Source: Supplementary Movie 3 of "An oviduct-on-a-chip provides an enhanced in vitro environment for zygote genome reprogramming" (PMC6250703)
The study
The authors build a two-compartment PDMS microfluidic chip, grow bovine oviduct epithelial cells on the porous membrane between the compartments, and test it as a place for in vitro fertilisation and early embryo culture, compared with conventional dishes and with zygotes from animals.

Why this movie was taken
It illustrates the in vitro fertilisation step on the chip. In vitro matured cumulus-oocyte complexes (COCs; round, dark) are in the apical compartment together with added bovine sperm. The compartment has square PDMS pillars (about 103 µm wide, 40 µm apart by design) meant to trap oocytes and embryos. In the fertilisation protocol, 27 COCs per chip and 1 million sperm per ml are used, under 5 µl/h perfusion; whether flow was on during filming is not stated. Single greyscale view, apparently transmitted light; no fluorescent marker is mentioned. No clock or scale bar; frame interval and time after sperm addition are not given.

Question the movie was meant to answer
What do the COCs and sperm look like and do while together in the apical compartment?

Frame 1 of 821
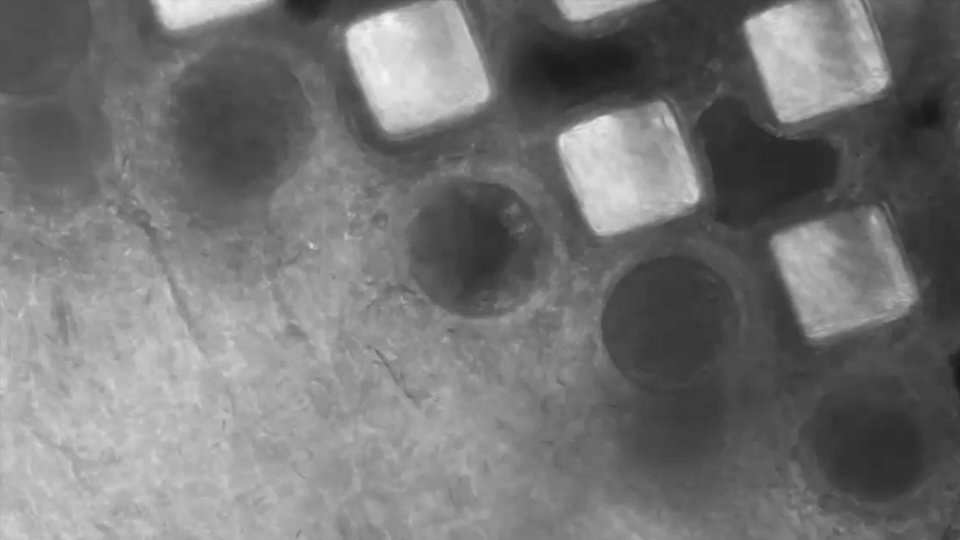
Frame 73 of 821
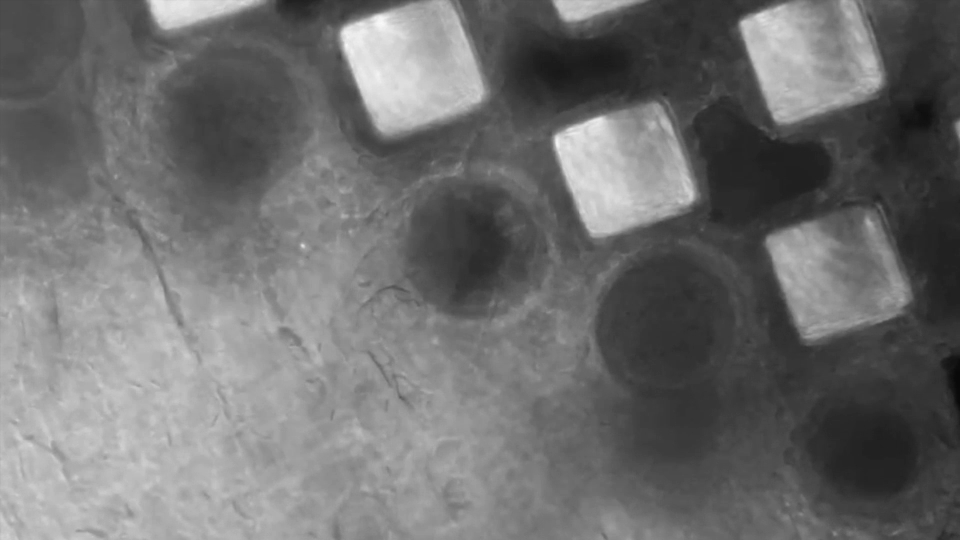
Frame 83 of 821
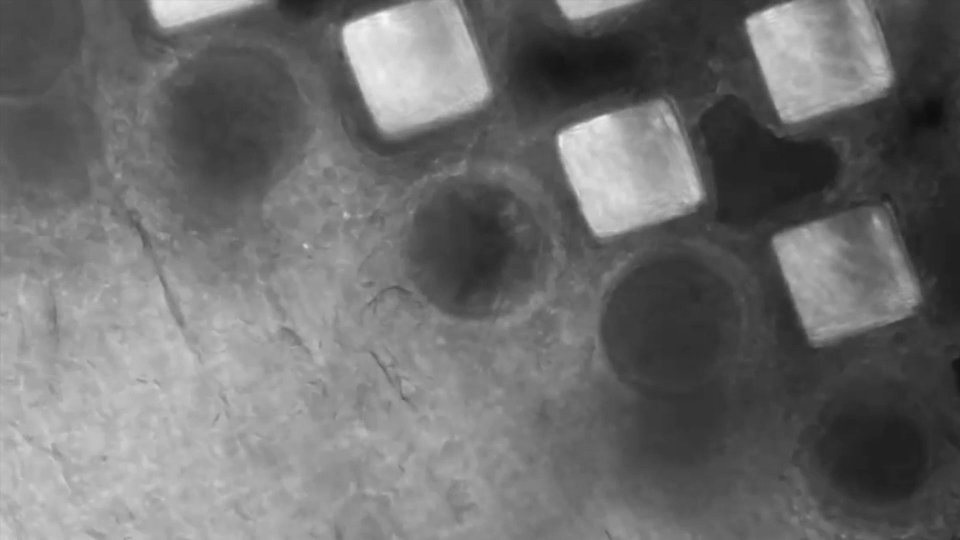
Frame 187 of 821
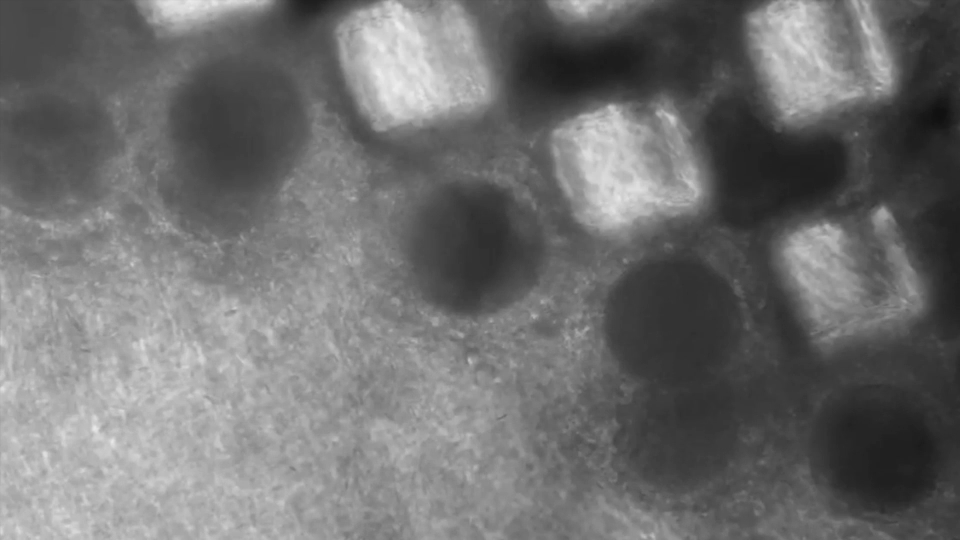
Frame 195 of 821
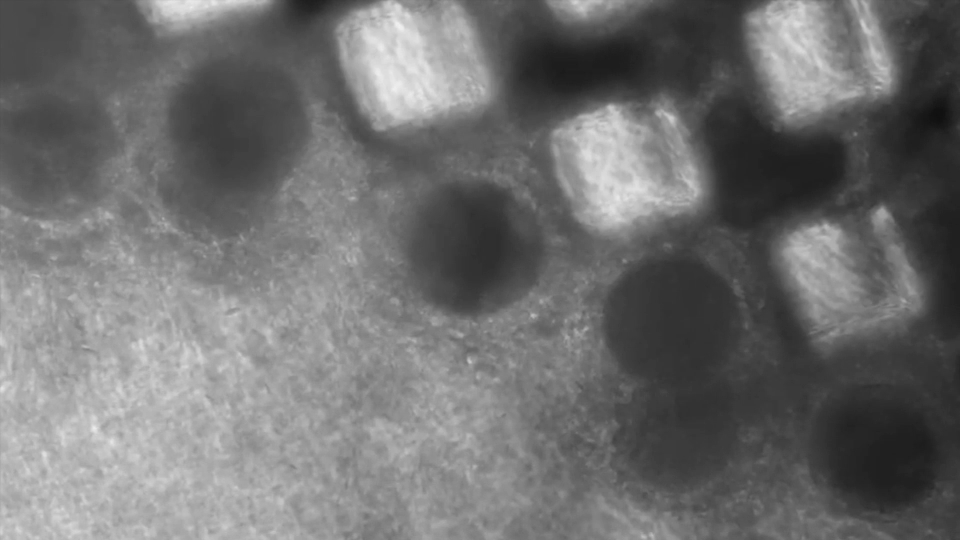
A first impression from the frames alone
Sperm-sized rods creep together toward the fence, perhaps too fast for simple perfusion. Frames (per-frame tracking in the notes): several rods slide toward the fence at about 0.3-0.45 µm per frame, even when not pointing that way, while swimmers advance 2-3 µm per frame. The ratio of roughly one to seven needs no clock. Inference: if swimmers move at tens of µm per second or more, as motile bovine sperm commonly do, the creep would be several µm per second or more. The stated 5 µl/h is about 1.4 nl/s, or 1.4 µm/s averaged over a hypothetical 1 mm² cross-section, and slower near a wall. Unless the channel is much narrower, thermal convection, settling after handling or cilia-driven flow may contribute. Cilia are worth testing, because oviduct cells on the floor could carry inactive sperm toward the oocytes.

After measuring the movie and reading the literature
Inactive sperm drift with fluid toward trapped eggs
In one film of an oviduct chip, most of the small rod-shaped objects that could be followed (148 of 163), probably sperm that are not swimming, drift slowly toward the side where eggs sit against a row of pillars, most likely carried by moving liquid, though what moves the liquid was not tested.

What could not be tested comes first: the film has no clock, no known focal height and no pump-off, cell-free or cilia-blocked control, and no other movie can stand in. The cause of the drift is therefore inferred.

The drift itself is seen. After registration on the epithelial folds, 148 of 163 moving tracks in frames 1-640 go up the image, toward the egg-trapping pillars; 15 go the other way. Space-time correlation of the whole area gives the same direction and loses it when frames are shuffled. Synthetic rods sent in other directions are recovered in their own directions. Pooled speed is about 0.26 µm per frame, somewhat below the first reader's figure.

Most rods do not point along their travel: only 21 of 89 lie within 30 degrees of it. So most are probably carried, though those 21 are the fastest and a few may swim slowly. Rods are taken as sperm by size and shape; no marker confirms it.

Direction is within about 15 degrees of the inlet-to-outlet axis judged from the pillar row. The plain reading is liquid moving through the fence. Height gives mixed evidence. At frames 331-411 drifting rods are sharp while folds are blurred. At the sharpest fold focus, 721-817, just one upward drifting track remains, although 9 to 12 of 12 injected rods are recovered there. Yet frames 1-67 also show folds fairly sharply and hold 14 upward tracks, and speed leans slightly upward with fold contrast. Time and focus change together, so "on the floor" is neither proved nor disproved, and cilia are not excluded.

Is it too fast for the pump? The paper's section, 2.8 by 0.37 mm, makes 5 µl/h a mean of 1.3 µm/s. One tracked swimmer at 2.1 µm per frame and a published bull sperm speed near 70 µm/s would put the drift at about 6-9 µm/s. With n of one swimmer, this is only a hint. A very small level difference along the tubing could supply it (my estimate; bore).

The nearest known result is immotile sperm flushed by ciliary current in bovine oviduct tissue. What is new is only a measured common drift in this film. The paper simulates flow and does not report drifting sperm in the passages read. Its plotted speeds and stated shear look far above what 5 µl/h gives through the stated section, which deserves a bead check. Otherwise the finding is real and ordinary.

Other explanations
(1) Cilia-driven flow, about 10%. For: BOECs on the chip are ciliated; ciliary current flushes away immotile sperm in bovine oviduct and moves beads at 127 µm/s ex vivo, ample; frames 1-67 show drift with folds visible, and the weak focus trend (rho +0.41) leans this way. Against: axial direction and similar velocity across x; almost no drift at the sharpest fold focus. Cells line floor, roof and pillars with no known common beat; beating was not measured. (2) Thermal convection or settling after handling, about 8%: settling alone gives no sideways motion; convection along the chip axis would be chance. The slowing with time (rho -0.66, p 0.003) is compatible with any decaying flow. (3) Slow self-propulsion or attraction to oocytes, about 4%: most rods are not aligned with motion, but 21 of 89 are within 30 degrees and those are the fastest (0.46 against 0.31-0.35 px/frame), so a few may swim slowly. (4) Stage, tissue, focus or compression artefact, under 3%: registration, shuffled and synthetic controls passed. (5) Plain 5 µl/h alone is included in the main explanation; it would need playback of roughly 4-8 frames per real second at these speeds, which would put the one tracked swimmer at about 8-17 µm/s, slow for bull sperm.

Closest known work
Nearest: PMC7536416 (opened by passages). Same: immotile bovine sperm carried by fluid over oviduct epithelium. Differs: tissue explant, current attributed to cilia, no chip, pillars or perfusion. PMC4832340 (opened by passages): bead transport 127 µm/s in bovine ampulla; beads, not sperm. PMC4031982 (opened by passages): bull sperm in controlled microchannel flow; swimmers, not passive drift. PMC6237856 (opened by passages): stallion sperm in channel flow; passages returned say nothing of passive drift. PMC5684205 and PMC13723625 (search listing only): hydrostatic head used on purpose to drive flow. PMC6250703 is the source. What is left as new: only a measured, common drift toward the pillars in this one film.

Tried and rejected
Depth profile as a decisive test: rejected, since focus and time are confounded and frames 1-67 show both visible folds and drift. Speed rise toward the fence: no steady trend. Blind tracker as the reason for no drift in 721-817: rejected by injected rods, 9-12 of 12 recovered. Swimmer speed distribution: not obtained; first tracker found none, a looser one found one convincing track; synthetic swimmers were detected in 88-96% of frames, but linking was never validated, so these counts do not show that swimmers are rare. The first full-field analysis did not finish and was redone.

